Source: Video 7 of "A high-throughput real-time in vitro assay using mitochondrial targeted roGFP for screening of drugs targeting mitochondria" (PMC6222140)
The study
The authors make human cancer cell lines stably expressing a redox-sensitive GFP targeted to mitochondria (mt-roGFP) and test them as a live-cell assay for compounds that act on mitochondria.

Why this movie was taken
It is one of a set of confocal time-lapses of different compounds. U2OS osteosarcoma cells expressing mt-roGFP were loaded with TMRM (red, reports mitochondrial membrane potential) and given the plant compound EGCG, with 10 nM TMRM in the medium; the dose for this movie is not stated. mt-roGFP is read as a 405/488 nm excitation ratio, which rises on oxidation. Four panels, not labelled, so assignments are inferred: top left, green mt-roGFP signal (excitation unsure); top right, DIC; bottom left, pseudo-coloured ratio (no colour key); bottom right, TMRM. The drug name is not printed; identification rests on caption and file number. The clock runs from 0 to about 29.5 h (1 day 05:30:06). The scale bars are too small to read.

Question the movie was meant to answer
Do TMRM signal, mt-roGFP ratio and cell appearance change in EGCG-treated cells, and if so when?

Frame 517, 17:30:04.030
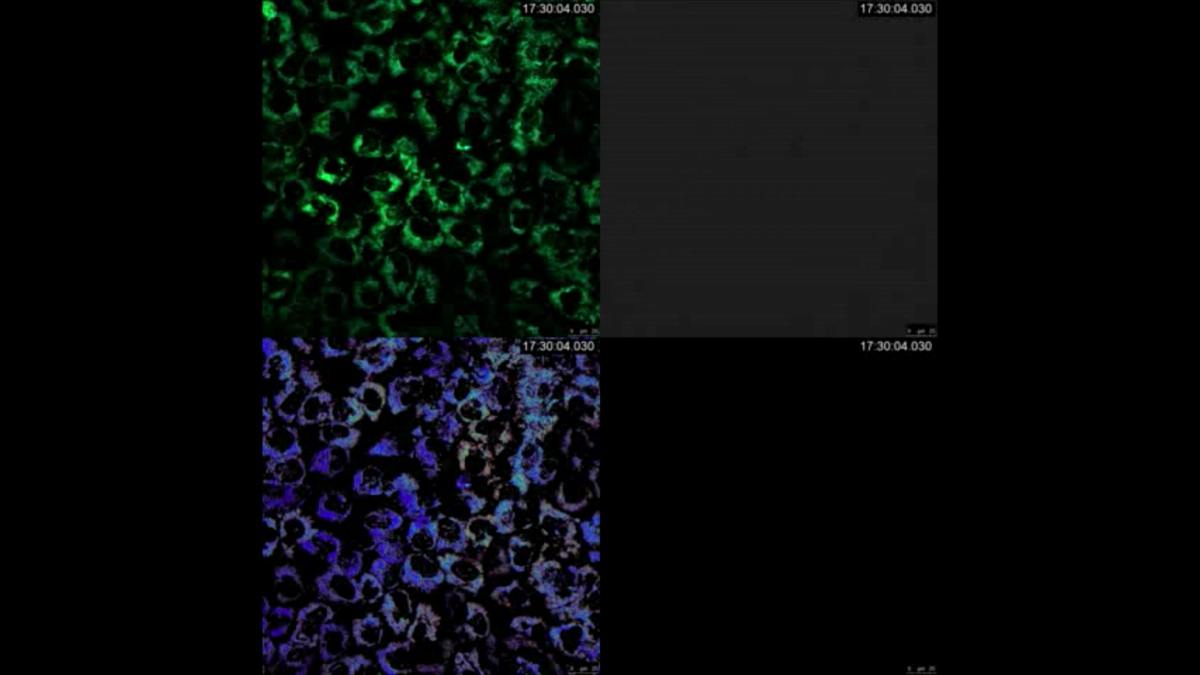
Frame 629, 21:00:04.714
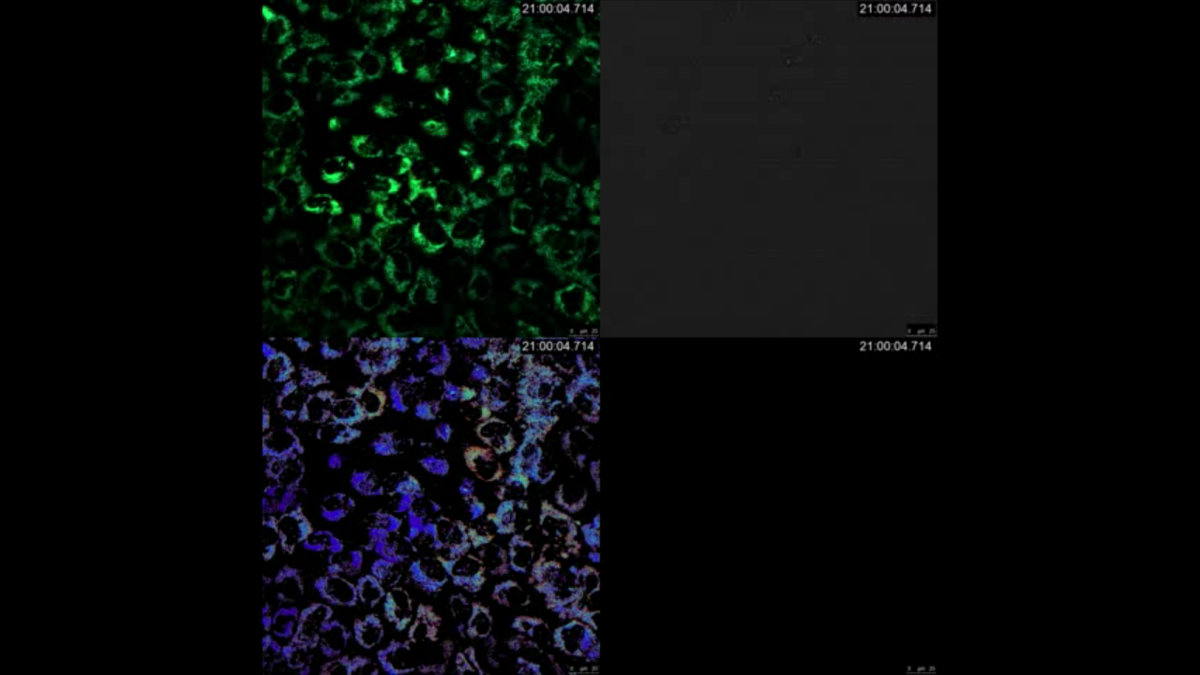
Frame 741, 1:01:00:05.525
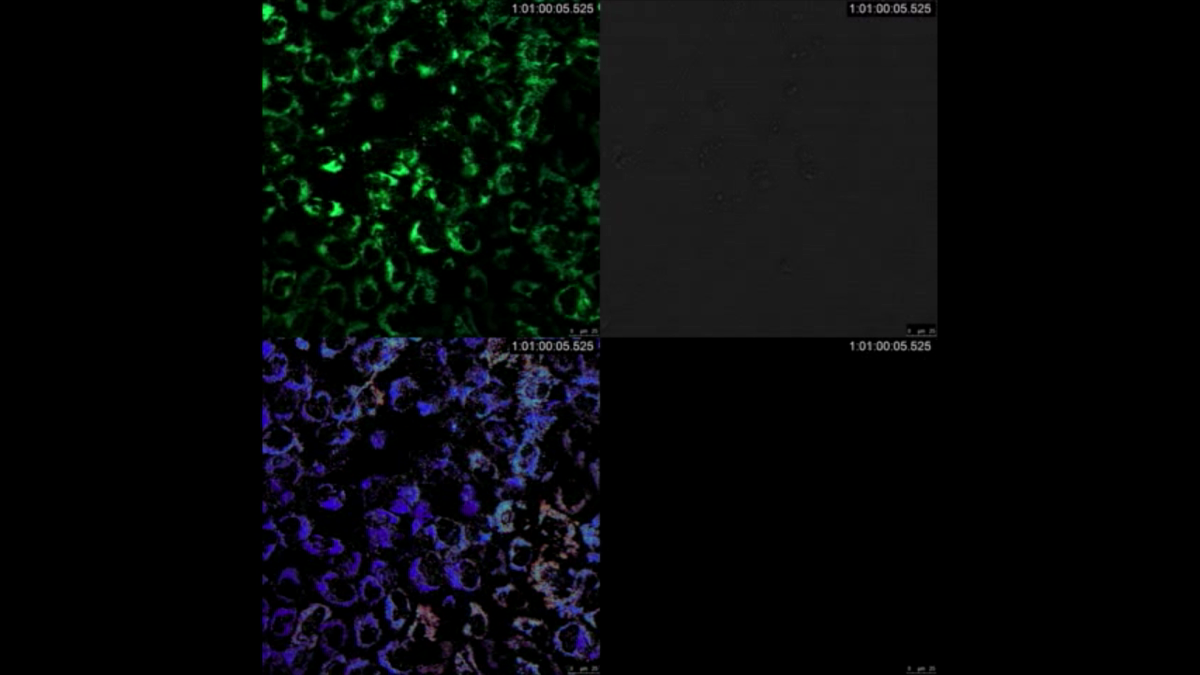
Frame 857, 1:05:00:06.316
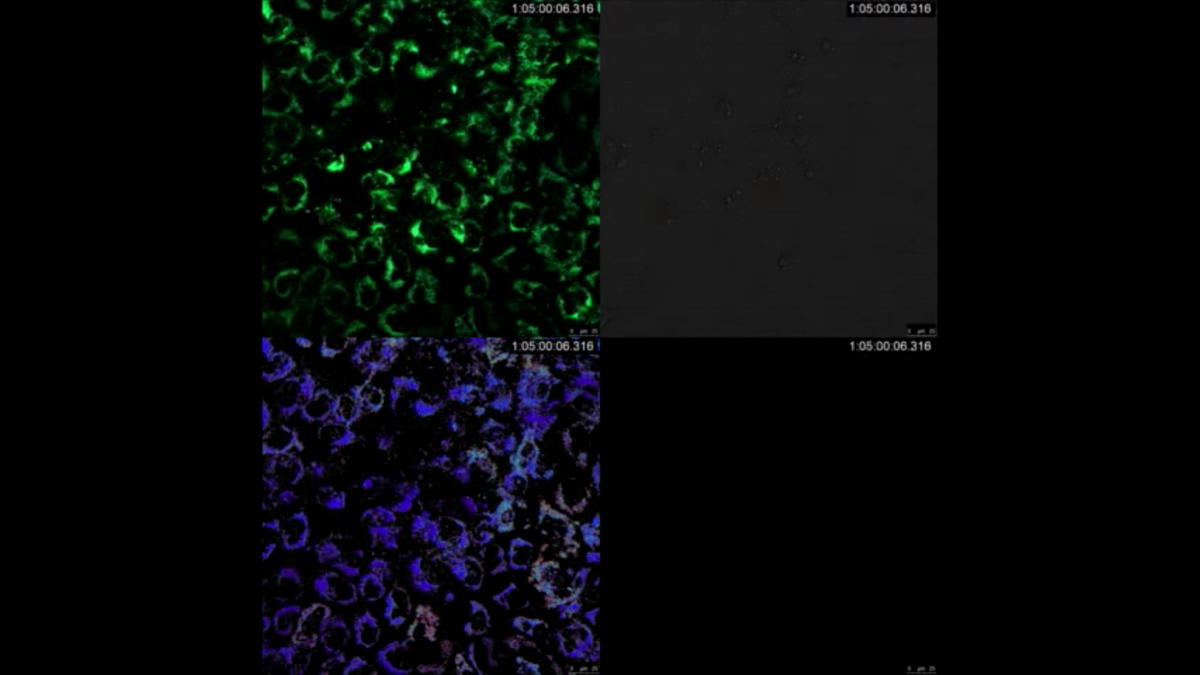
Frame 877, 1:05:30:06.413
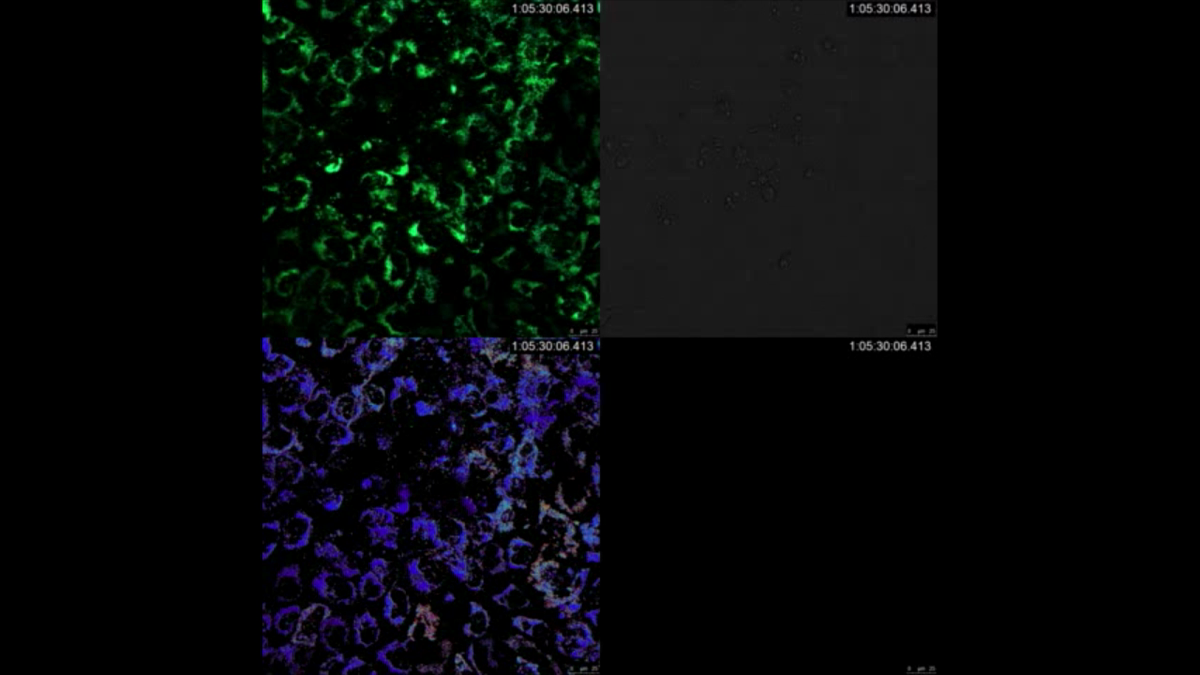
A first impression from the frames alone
Deaths cluster around a gap that already existed, so exposed edge rather than crowding may sensitise cells. A sparse dark space is present in this area from the first frames and is clearly outlined by 8-10 h. Between 19.5 and 21 h several cells around it compact within a short window and the gap widens, while tightly packed cells farther from it keep rings and crescents to the end. The notes link death to crowding; the frames fit edge position at least as well. Inference: edge cells may receive more EGCG or peroxide, lose neighbour contacts, or be exposed to factors from the first dying cells. The tight timing could mean neighbour-to-neighbour spread.

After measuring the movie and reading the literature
Dying cells cluster mid-field, not at gap edges
In one field of EGCG-treated bone-cancer cells, 16 of 59 clearly scored cells collapsed, grouped in the middle and upper part of the picture while a dark space there grew, but cells on its rim (4 of 11) did not collapse more often than cells a little further in (7 of 17).

What cannot be tested comes first: there is no untreated or second EGCG movie, no patterned gap and no catalase, and scoring was by one unblinded observer. The cause of death placement is therefore open.

The first reader saw cells around an elongated dark space collapse between 19.5 and 21 h, and proposed that an exposed edge, or spread between neighbours, sensitises cells. Part of this holds. Of 67 cells scored, 16 compacted, 43 survived and 8 were unclear. DIC shows rounded bodies in the same zone late on. The dark space widens: darkness in its 40 px rim goes from 0.23 at 10 h to 0.49 at 23 h, and deaths are clustered. Loss in the closest 25 px exceeds that for about 98% of shifted outlines.

The edge reading does not follow. The gap was not stable: under half of its 10 h area was dark at 2-4 h. Within 25 px of it 4 of 11 cells died; 25-75 px away, 7 of 17. At other large dark areas only 4 of 32 died, while 8 of 16 cells near none of these areas died. Poor DIC means none of these areas is proven to be bare plastic. The extra area loss is mostly in the first 10 px and flat from 10 to 80 px.

Timing gives no support. Deaths run from 16.5 to 24 h; the two earliest lie 48 and 66 px from the gap; time is unrelated to distance (rho 0.08), and near cells did not die closer in time than chance (Knox p 0.57-0.99). Sixteen deaths at half-hour sampling would miss weak or fast spread.

A simpler account is a mid-field patch of deaths with the gap inside it. Distance to field centre does better than gap distance (AUC 0.81 against 0.73), though the two are equal if unclear cells are counted as alive, and gap distance still adds information in a joint fit. The centre is brighter, so detection is easier there.

In staurosporine, 23 dead bodies are not nearer starting gaps overall (p 0.36; one earlier point, n=6, p 0.029); resveratrol rims barely change.

Figures 2-5 of the paper show EGCG as a minority with high ratio, as annexin-positive cells and as flow plots, never by position; supplementary images could not be opened. Spread of oxidative damage to neighbours is known (PMC5292780). I rate the edge claim unsupported, with low interest.

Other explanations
1. Exposed edge sensitises cells: for, rim area loss (top 1.7% of shifts) and gap distance AUC 0.73, p 0.007. Against, rim deaths 4 of 11 versus 7 of 17 further in, 4 of 32 at other gaps, no time gradient, no overall repeat in staurosporine. With 11 rim cells, a modest effect cannot be excluded. About 10%.
2. Neighbour-to-neighbour spread: for, spatial clustering. Against, no near-and-soon excess (Knox p 0.57-0.99); n=16 at 30 min sampling would miss fast or weak spread. About 6%.
3. Crowding: density AUC 0.64-0.71, weaker than position; counts fluorescent cells only. About 8% as main driver.
4. Detection bias or photodose: the central area is brighter (36 against 23 in the lower part; early green AUC 0.64-0.72), so compaction is easier to score there. DIC rounding in the same zone argues against pure bias, but DIC is heavily compressed and fades from 72 to 26 grey levels. About 11% as the whole story.

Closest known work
Nearest opened: PMC5292780 (passages): photo-oxidative stress in one retinal pigment cell sends signals to neighbours, followed by death by 24 h. Same: death clustered among neighbours under oxidative stress. Differs: defined source cell, measured transfer, gap-junction blockers. Nothing secure is left as new here beyond one field's uneven deaths.
PMC6222140 (opened in passages): the source paper; reports EGCG effects, nothing on position.
PMC8590049 (opened in passages): stressed cells protect neighbours through FGF2; opposite sign, no gap geometry.
Not opened, search results only: PMC11639682 and PMC11947162 (ferroptotic waves and contact-dependent spread); PMC11308913 (apoptosis-induced ERK waves); PMC4300611 and PMC6389193 (EGCG in osteosarcoma cells).
Nine searches found no paper on gap-edge sensitivity to EGCG; that does not show absence.

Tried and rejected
Predictors tried: distance to this gap, to other gaps, to any gap, density, early brightness, field position, each with ambiguous cells dropped, dead, or alive. Dead cells were if anything farther from the other gaps (medians 37 against 21 px, p 0.048). Knox tests at 45/60/80 px; time against distance; shifted-outline null; arbitrary-centre comparison; staurosporine and resveratrol. TMRM panel is essentially black. The first cell-table run crashed part way and was rerun whole. Weak points: one unblinded scorer, hand coordinates, deaths timed to about 1 h from selected frames, one mask threshold, many tests uncorrected; 'gap' means mitochondria-free dark area, since DIC cannot confirm bare plastic.

